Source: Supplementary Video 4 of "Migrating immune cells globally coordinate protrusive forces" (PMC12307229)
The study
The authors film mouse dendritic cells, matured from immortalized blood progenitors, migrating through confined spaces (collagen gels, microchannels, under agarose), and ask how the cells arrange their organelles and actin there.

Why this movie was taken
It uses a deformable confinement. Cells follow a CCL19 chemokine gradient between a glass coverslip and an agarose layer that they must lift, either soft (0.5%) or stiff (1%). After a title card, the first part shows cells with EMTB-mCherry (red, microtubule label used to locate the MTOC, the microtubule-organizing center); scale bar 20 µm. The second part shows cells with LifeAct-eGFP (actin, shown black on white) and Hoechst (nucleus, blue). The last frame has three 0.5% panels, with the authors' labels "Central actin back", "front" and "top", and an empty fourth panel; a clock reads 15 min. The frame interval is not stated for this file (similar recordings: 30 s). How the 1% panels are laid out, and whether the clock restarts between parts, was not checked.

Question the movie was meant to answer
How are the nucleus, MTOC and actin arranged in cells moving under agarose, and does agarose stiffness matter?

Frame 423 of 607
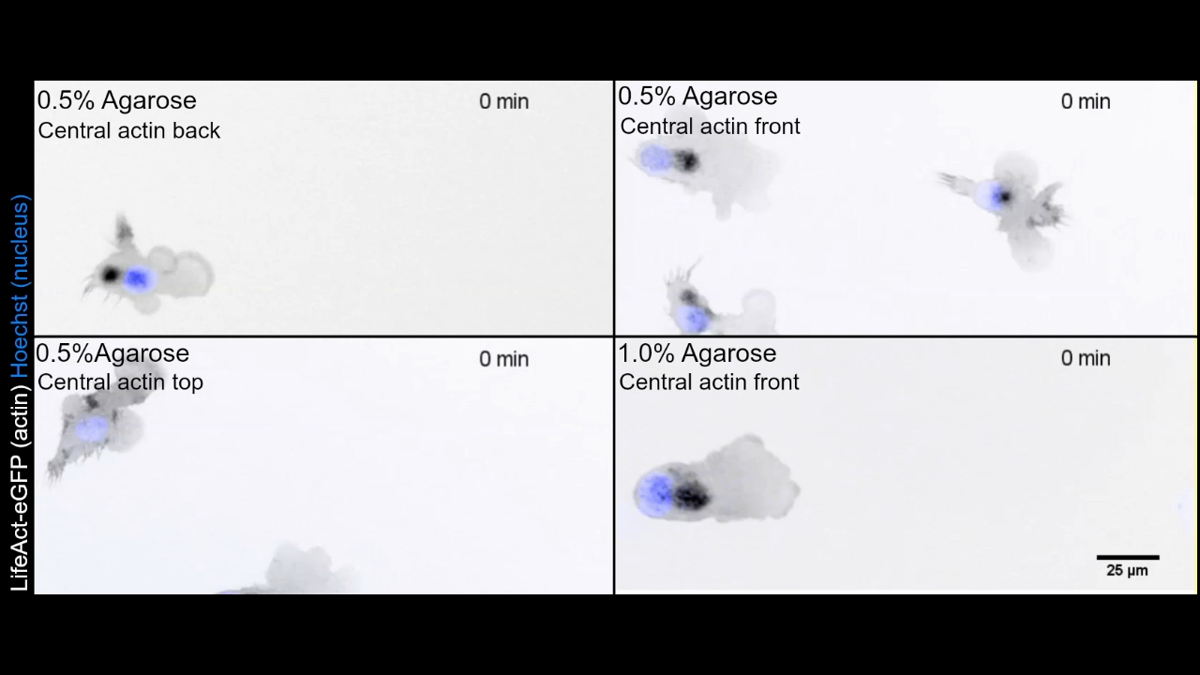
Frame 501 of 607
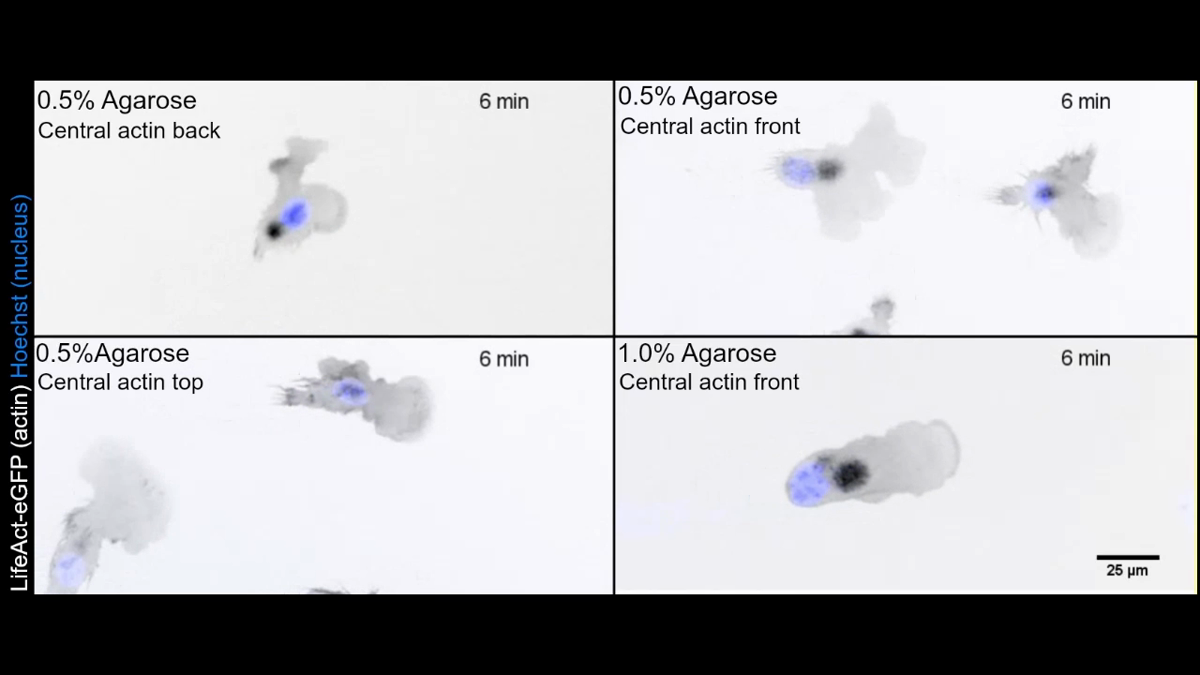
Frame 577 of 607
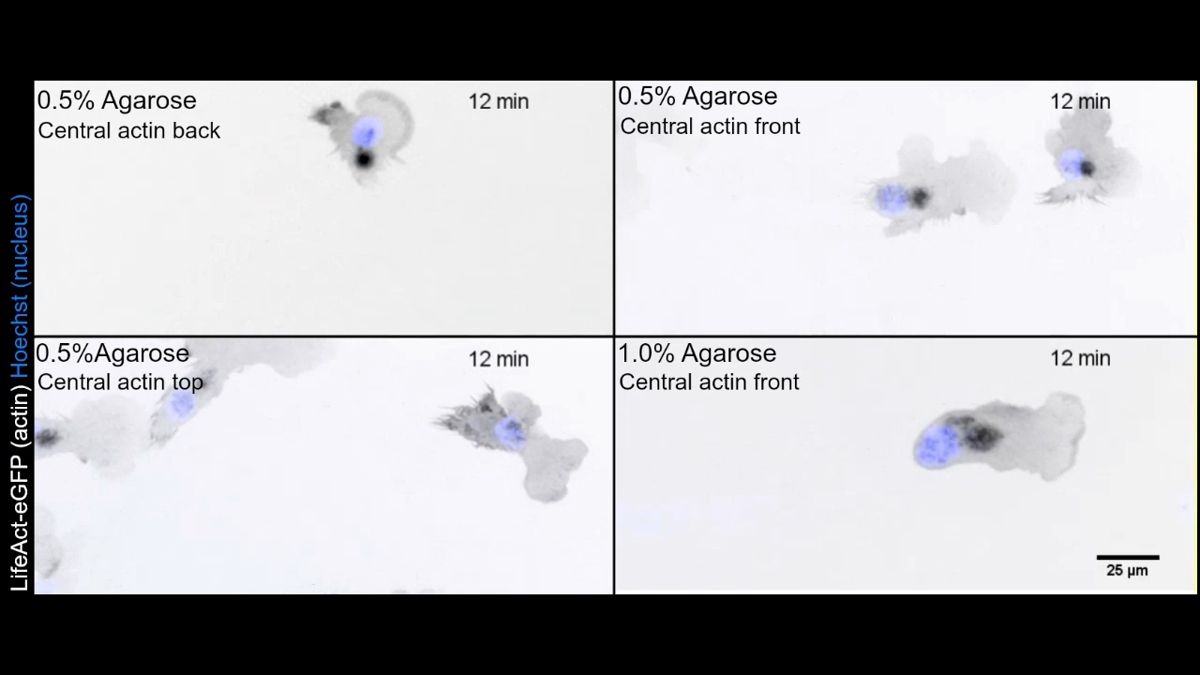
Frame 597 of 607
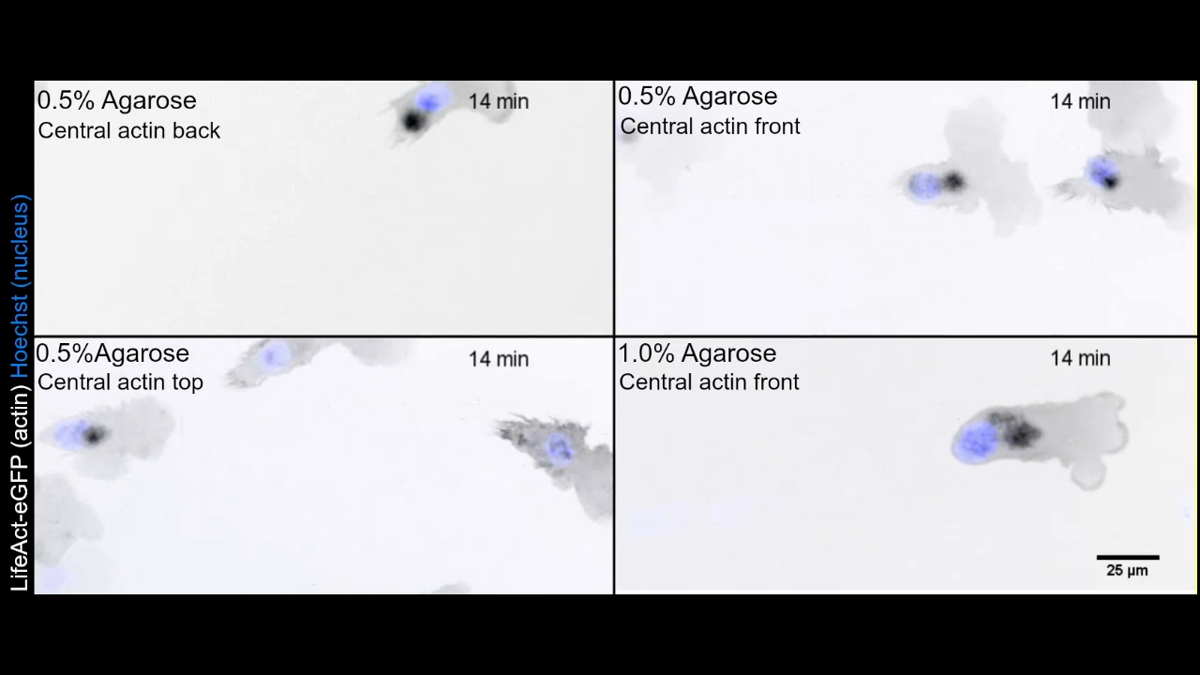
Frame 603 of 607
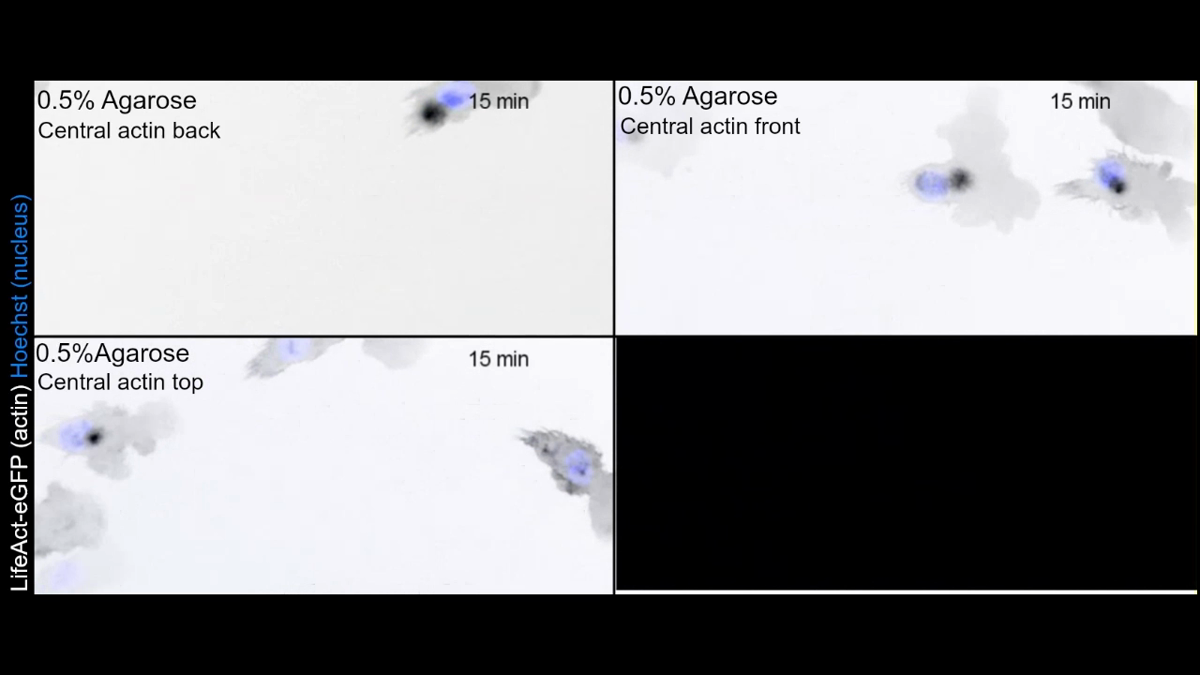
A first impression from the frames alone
Central actin pool dissolves and rebuilds each time the cell replaces its leading lamella. Seen: the LifeAct pool beside the nucleus fades at about 2.5-4 min, returns by 5-6 min, nearly vanishes again at 10-11 min and is dense at 12 min. Both losses coincide with old lobes collapsing into dense, spiky edges while a new lamella spreads. The left-hand pool in the same field stays dense, so focus drift is unlikely. Inference: central and peripheral actin may draw on a shared supply of monomer, Arp2/3 or Cdc42 signalling, so the pool could be switched off while a new front is chosen. A change in gel load is an alternative. The authors title another video as showing communication between the two actin populations, so coupling itself may not be new. The whole loss-and-regrowth cycle tied to a turn is the less explained part. It is two cycles in one cell.

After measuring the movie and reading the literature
A cell's central actin pool vanishes and returns
In one of five migrating immune cells measured under gel, the dense actin clump beside the nucleus disappeared twice and rebuilt within about two minutes, while dense actin appeared in collapsing old lobes and the cell's total actin signal barely changed.

Not testable here, and needed first: whether the pool moves in height, whether actin itself (rather than the LifeAct label) moves to the edge, and whether gel load changes. No z-stack, GFP-actin or beads exist for this cell. The claim 'each time' came out against the first reader.

Dendritic cells squeezed under agarose build a dense clump of actin near the nucleus. In 1 of 5 cells traced in this movie, the clump is lost and rebuilt twice; in the other four it never falls below half its own maximum. In that cell the pool signal drops from 25,181 to 556 between 1.5 and 3.5 min, recovers to 28,278 by 6 min, drops from 25,727 to 616 by 10.5 min, and is back at 24,014 at 12 min. There is no splice, the neighbour stays steady, and cell texture is sharper during the losses, although the nuclear edge softens.

Total LifeAct varies by 3.5%, while dense actin in the collapsing lobes rises as the pool falls (r = -0.83, edge 30 s earlier). The statistics are marginal: surrogate p = 0.04, and one of 23 circular shifts does as well. A constant total favours anticorrelation anyway, and at the first image a dense edge coexists with a full pool.

Of four lobe exchanges, two empty the pool, one halves it and one leaves it untouched. Lamella exchange is therefore not sufficient.

In Video 3, one of two TIRF cells loses about 88% of its pool as a new lamella spreads; the other shows the opposite correlation (+0.40). In Video 12 the authors' pool mask briefly vanishes near maximal area, perhaps through segmentation.

The source paper already states the rule: central actin anticorrelates with protrusion actin, area and speed, and may compete for polymerization. Fig. 1k-m shows this assay only as stills and pooled intensities. Reviewers asked for a polymer balance and the authors conceded LifeAct's weakness at protrusions. In pillar mazes central actin rises as a lamellipodium retracts, the opposite sign to the two cycles here.

What remains new is narrow: a near-complete off/on cycle in one wild-type cell under soft gel. Redistribution is the likeliest reading (about 0.7); its cause is unknown, and brief unloading is a serious rival. A many-cell test should ask whether dense, contracted lobes, rather than lamella exchange, precede pool loss.

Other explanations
(1) Brief unloading of the cell body. FOR: the paper's pool is confinement-dependent (Ext. Data Fig. 1e) and the losses were found under soft gel, none in the single 1% cell. AGAINST: no distinctive nuclear area or speed change, which is weak evidence; gel beads needed. About 0.35, compatible with redistribution. (2) Pool moves out of focus. FOR: single plane, nuclear edge gradient dips. AGAINST: widefield for this type of analysis, sharper cell texture, steady neighbour. About 0.15. (3) Pool disperses into perinuclear haze. FOR: raw core signal 89,700 at frame 461 and 87,000 at 551, against 101,800-110,100 before. AGAINST: 68,600 at frame 473 while the outside rises to 174,500. About 0.2. (4) LifeAct crowding in retracting bundles mimics a gain; the authors concede LifeAct does not accurately reflect actin at protrusions. This undermines the edge half of the claim, not the pool loss. (5) Splice, bleaching or rescaling: not supported.

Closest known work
Nearest: PMC12307229 (source, opened). Same pools, negative coupling and proposed competition; left as new is only the near-complete off/on cycle, in 1 of 5 cells, and its coincidence with dense collapsing lobes. PMC12889812 (opened at passages): zebrafish neutrophils, central actin burst depends on confinement, Cdc42 and WASP; no lobe-exchange cycle in the passages read. PMC4796365 (opened at passages): Arp2/3 perinuclear actin in DCs in constrictions; no coupling to lamella turnover in the passages read. PMC12533555 (opened at passages): front and rear DC actin pools, different structures. PMC7850500 (not opened; search abstract only): excitable actin and amoeboid turning, theory.

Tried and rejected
My first draft listed the 1.5 min collapse as an exchange without loss; event counting shows the pool empties within the next 2 min, so it is now counted for the claim. First threshold test gave weak correlations because clock text entered the mask, repeated without text. Pool/periphery correlations for back, top and 1% cells are not used: captions inflate masks, and the 1% pool straddles the ROI (r -0.86 may be a partition effect); replaced by mask-free peak traces. Left-cell early outer-actin values are inflated by the caption. In that cell pool and area correlate at -0.33 at zero lag, -0.57 at lag -1 (same caption caveat). Area at zero lag does not predict the pool in the right cell. Literature searches found no off/on cycle, in openly licensed papers only.

